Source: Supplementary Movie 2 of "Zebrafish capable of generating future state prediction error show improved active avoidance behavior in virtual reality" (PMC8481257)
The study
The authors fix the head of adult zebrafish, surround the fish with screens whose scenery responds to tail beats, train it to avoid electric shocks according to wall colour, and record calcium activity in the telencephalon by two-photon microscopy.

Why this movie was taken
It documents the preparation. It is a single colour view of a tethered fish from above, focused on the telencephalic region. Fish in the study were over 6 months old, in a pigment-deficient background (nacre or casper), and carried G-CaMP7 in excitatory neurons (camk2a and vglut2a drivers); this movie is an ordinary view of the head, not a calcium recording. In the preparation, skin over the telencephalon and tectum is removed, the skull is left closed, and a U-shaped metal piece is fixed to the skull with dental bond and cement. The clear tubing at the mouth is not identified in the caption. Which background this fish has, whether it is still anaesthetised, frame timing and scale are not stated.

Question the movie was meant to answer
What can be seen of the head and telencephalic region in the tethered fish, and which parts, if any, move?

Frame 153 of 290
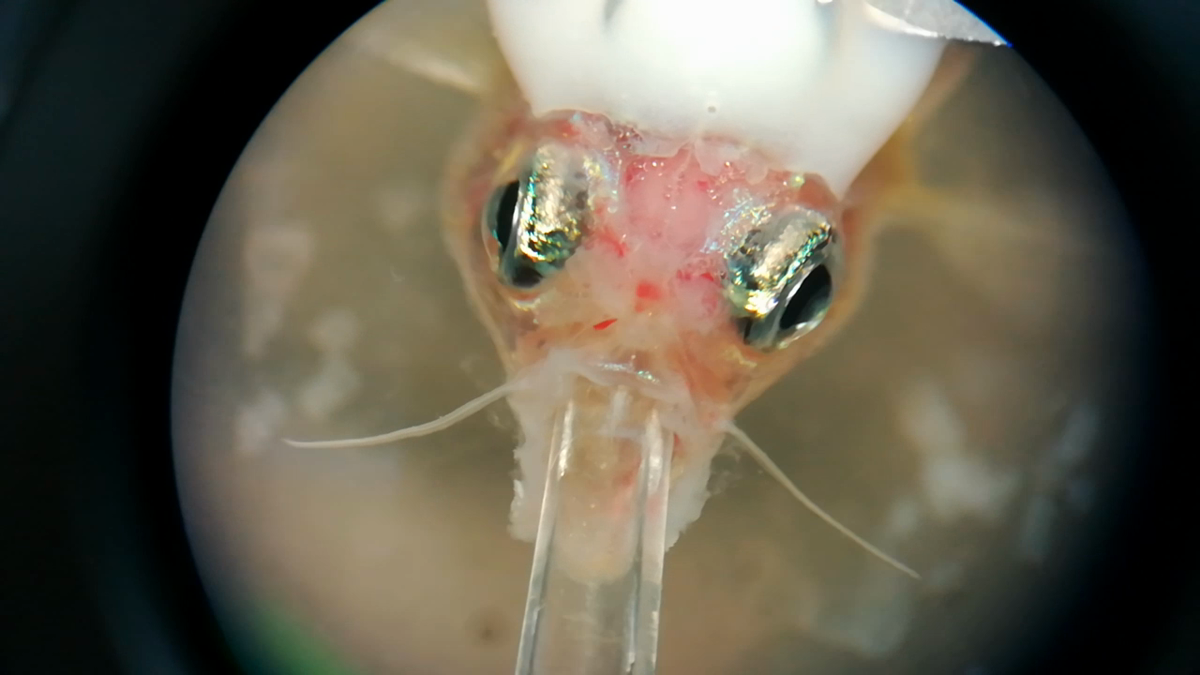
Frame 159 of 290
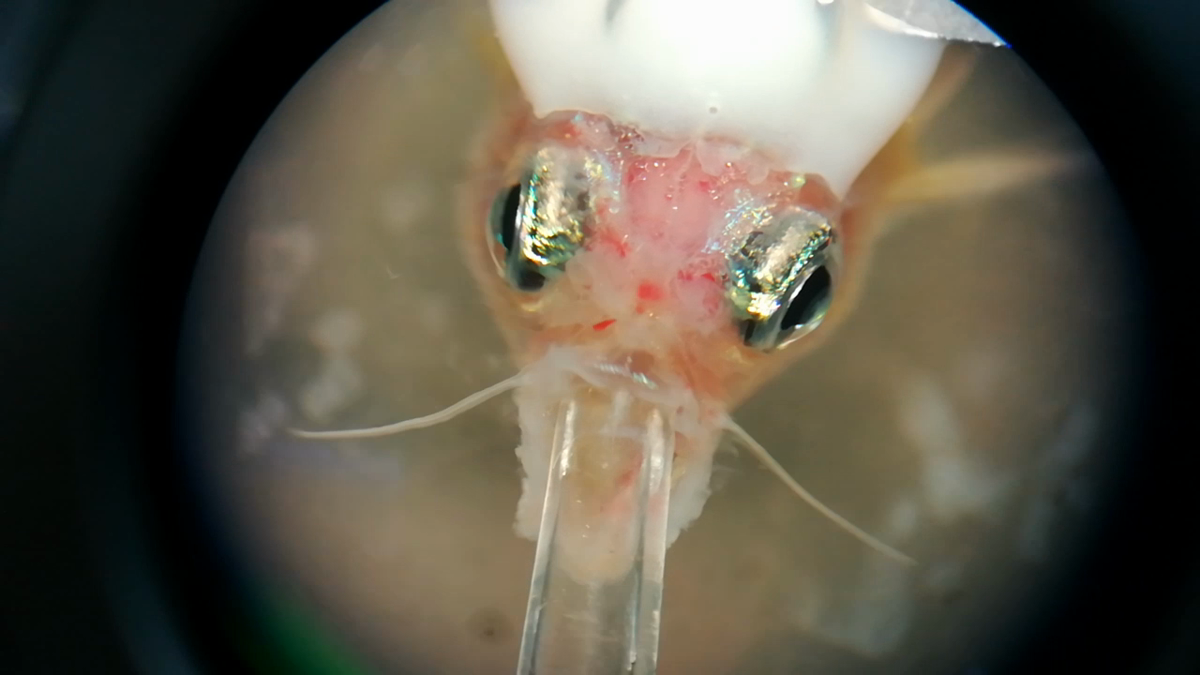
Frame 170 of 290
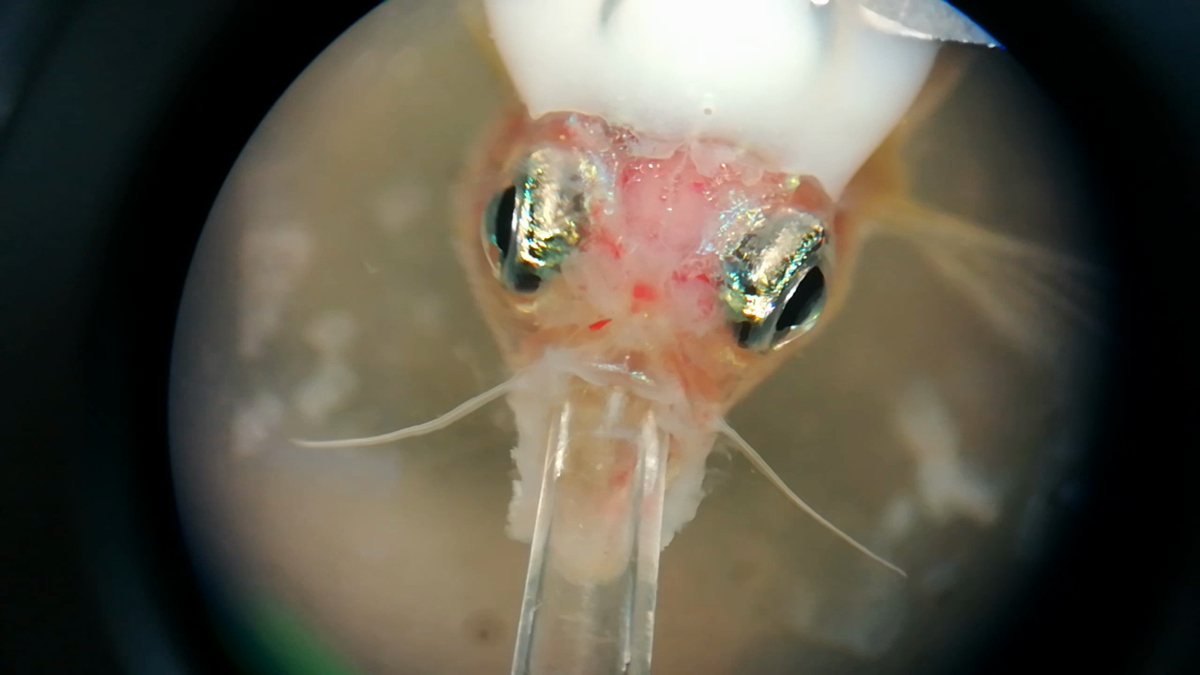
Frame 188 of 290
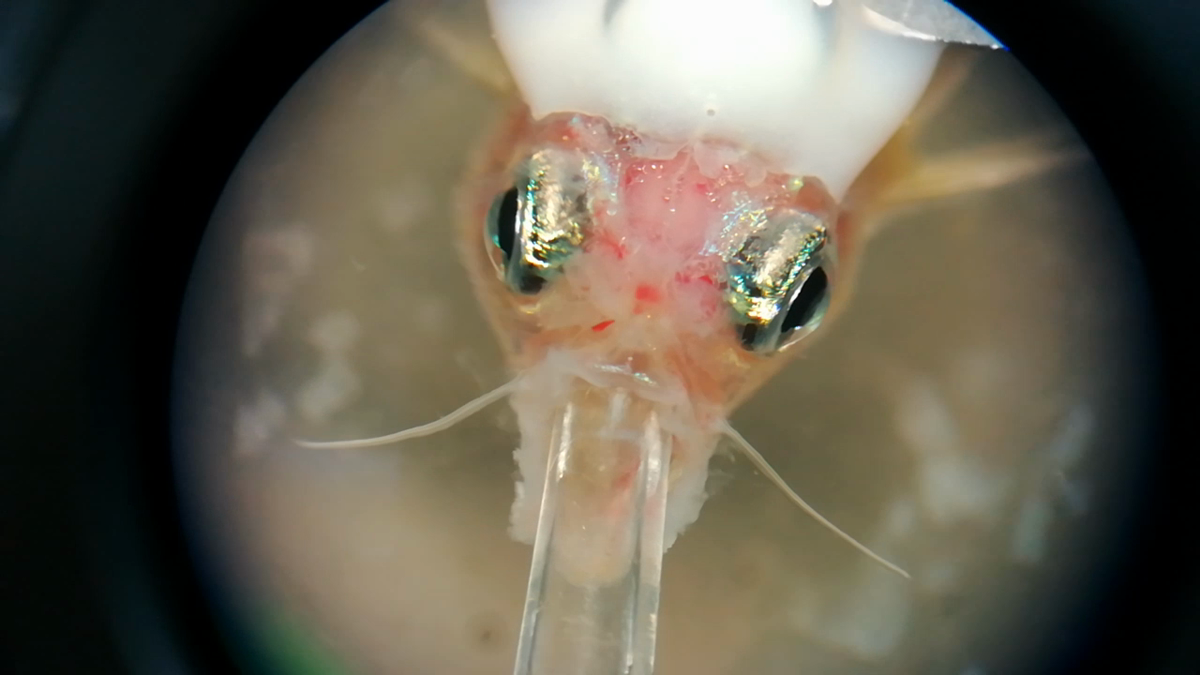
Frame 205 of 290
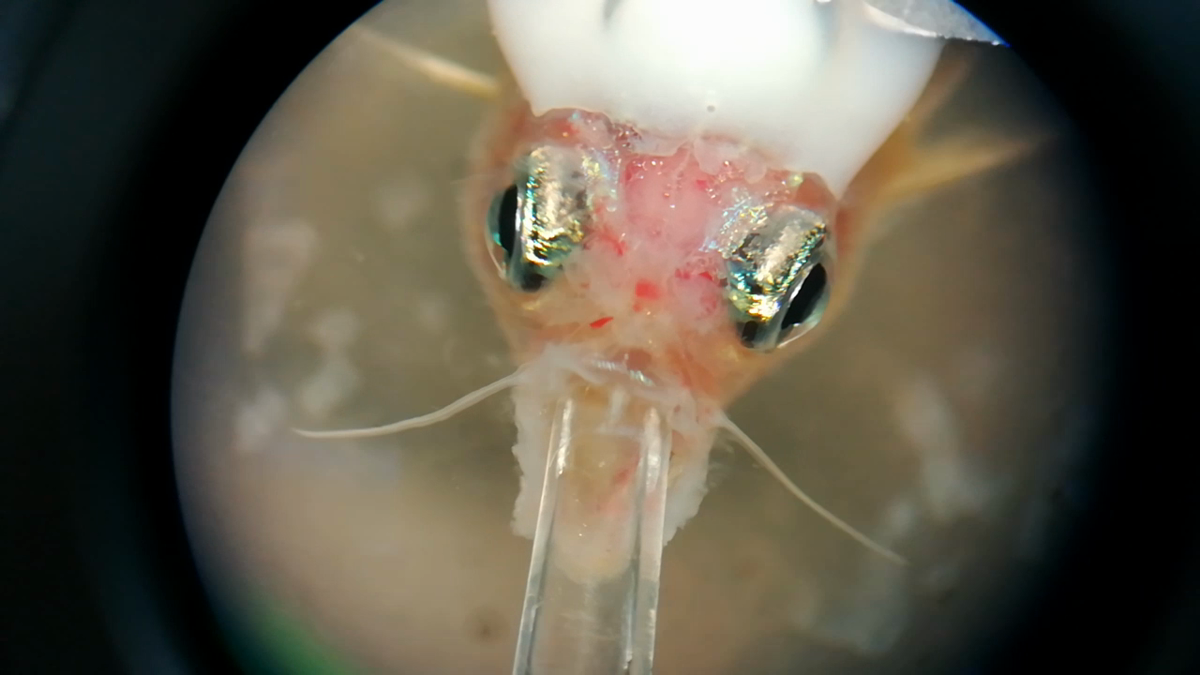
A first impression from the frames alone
All three saccades go the same way, and the final slow drift carries the eyes past their starting position. Seen: the eyes hold nearly still for about 150 frames. Fast conjugate turns follow at 151-153, 210-212 and 238-239, each turning the visible-fin-side eye toward the nose and the other toward the tail. Slow opposite drift follows each, and by 290 both eyes lie beyond their pre-151 position. No return saccade is seen. Known: spontaneous saccades in larval zebrafish commonly alternate in direction, and a leaky integrator lets the eyes drift toward rest but not through it. Inference: the one-way sawtooth looks more like nystagmus. It could be optokinetic slow phases from unseen moving scenery, a vestibular or integrator imbalance caused by the mounting, or a directional turning drive. The late onset argues against a nystagmus present throughout. Three events are too few to exclude chance, and pupil angles from above are sensitive to small view shifts.

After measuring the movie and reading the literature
Three same-way eye flicks, then an overshooting drift
In one head-fixed adult zebrafish both eyes flicked to the fish's right three times out of three (the third flick small), and after one of the three flicks they drifted slowly leftward past every position held earlier in the short film, for a reason the film cannot show.

The cause of this eye movement cannot be tested here: there is one fish, one short film, no frame rate, no view of the side scenery and no second movie showing eyes. What can be tested is whether the movement is real, and it is.

An adult zebrafish with its head cemented still can move its eyes, gills and pectoral fins. I aligned every frame on the skull and measured each eye by matching the whole eye and by the long axis of the pupil. In 3 of 3 flicks both eyes turn to the fish's right: frames 152-153 (8.2 and 6.1 degrees), 211-212 (6.1 and 4.8) and a small one at 239 (1.4 and 2.3). No leftward flick above about 2 degrees was found. The same fit on the skull stays within 0.3 degrees.

In 1 of 3 slow drifts, the last, both eyes pass every earlier position at about frame 274, ending 2.3-2.5 and 1.4-1.5 degrees beyond their place just before the first flick. The other two drifts do not reach it, and the second is cut short. The early stretch is not still: the eyes creep 1-2 degrees.

One fixed rest point with one decay constant describes the drifts poorly; letting it move for the third drift fits better. Where it moves to is not determined, because fits of single drifts disagree widely. Late on, the pupils widen in one eye and narrow in the other, and two snout patches shift at the flicks, so a little roll or lighting may be mixed in.

This is thin evidence for nystagmus. Larvae repeat saccade direction 22.9% of the time, so two repeats in a row occur about once in twenty by chance. A shifted rest point is known in larvae after long one-way visual motion, the nearest result I opened; stimulus history here is unknown. The right pectoral fin moves near 3 of 3 flicks (p=0.01), but this was chosen after viewing, its timing varies, and the other fin gave p=0.07-0.08.

The source paper notes saccades in the movie description only. Fig. 1 and Supplementary Fig. 1, which show this preparation, plot no eye position. I judge this a real but brief case of known eye behaviour, saccades with imperfect gaze holding. What is new is only the single overshooting drift in an adult.

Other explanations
1. Optokinetic slow phase or afternystagmus (about 0.2). For: drift 3 is nearly linear; a shifted null occurs in larval afternystagmus. Against: no consistently moving scene in the background strips. Untested: side scenery and stimulus history are not available.

2. Gaze part of attempted rightward turns (about 0.15). For: the fish's right pectoral fin moves near 3 of 3 saccades (circular-shift p=0.01); larval saccades accompany same-side turns. Against: window and region were chosen after viewing and four tests were made (the other fin gave p=0.07-0.08); timing is inconsistent, the burst following saccade 1 (about 156) and preceding saccade 3 (234-235); the fin also bursts without saccades, for example at about 14 and 203; the tail is unseen; it does not explain the overshoot.

3. Vestibular or integrator imbalance from mounting or anaesthesia (about 0.1). For: the early creep has the same direction. Against: it is tiny, and a late change is needed. Untested.

4. View tilt, head roll or tracking artefact as the whole cause (about 0.05). For: snout patches shift up to about 2 px at saccades and pupil widths change oppositely in the two eyes late on. Against: skull null, synthetic rotations, orbit patches, both methods and both eyes, and the snout patches are back near baseline at 280-290.

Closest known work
Nearest for the overshoot: PMC6910917 (opened, passages read): after long one-way stimulation, larvae show negative afternystagmus with a shifted null; before it, bidirectional saccades and centripetal drifts. Differs: stimulus known, larvae, minutes of beats.

Nearest for the saccades: PMC8260785 (opened, passages read): larval spontaneous saccades in the dark, mostly alternating, 22.9% repeated in direction, same-direction median 8 deg. Differs: larvae, long records.

PMC5050213 (opened, passages read): larval centrifugal saccades and centripetal drifts, time constants 1.8 and 3.8 s; resembles drift 1.

PMC7618497 (opened, passages read): conjugate saccades as optokinetic fast phases, scanning, and turns of the same laterality; larvae.

PMC2717804 (opened, passages read): belladonna mutants with congenital nystagmus from misrouted optic nerves; not this genotype as far as stated.

PMC5608914 (search opening only): hindbrain oscillator for saccades and orientation.

Left as new: only the instance, one overshooting drift in one head-fixed adult with no known stimulus. I found no adult zebrafish record of this in three searches of saccade and gaze terms, which is a limited search.

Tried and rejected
View tilt or image drift as the whole cause: disfavoured by the skull null, synthetic rotations and orbit patches, though two snout patches moved more. Reference bias: overshoot persists with references 60, 211 and 290. Repeated frames: none found. One fixed null and decay constant for all three drifts: poor fit. Null change after saccade 2 instead of 3: worse BIC (-248 against -324), but drift 2 alone does not fix its null. Leftward saccades: none above about 2 deg. Scene motion: only brightness and vignette wander, probably a shifting camera (inference). Absolute time: not recovered; the gill rhythm of about 4.6 frames could be aliased. A first script ran out of memory and a first eye fit returned nothing; both were rerun in lighter form.

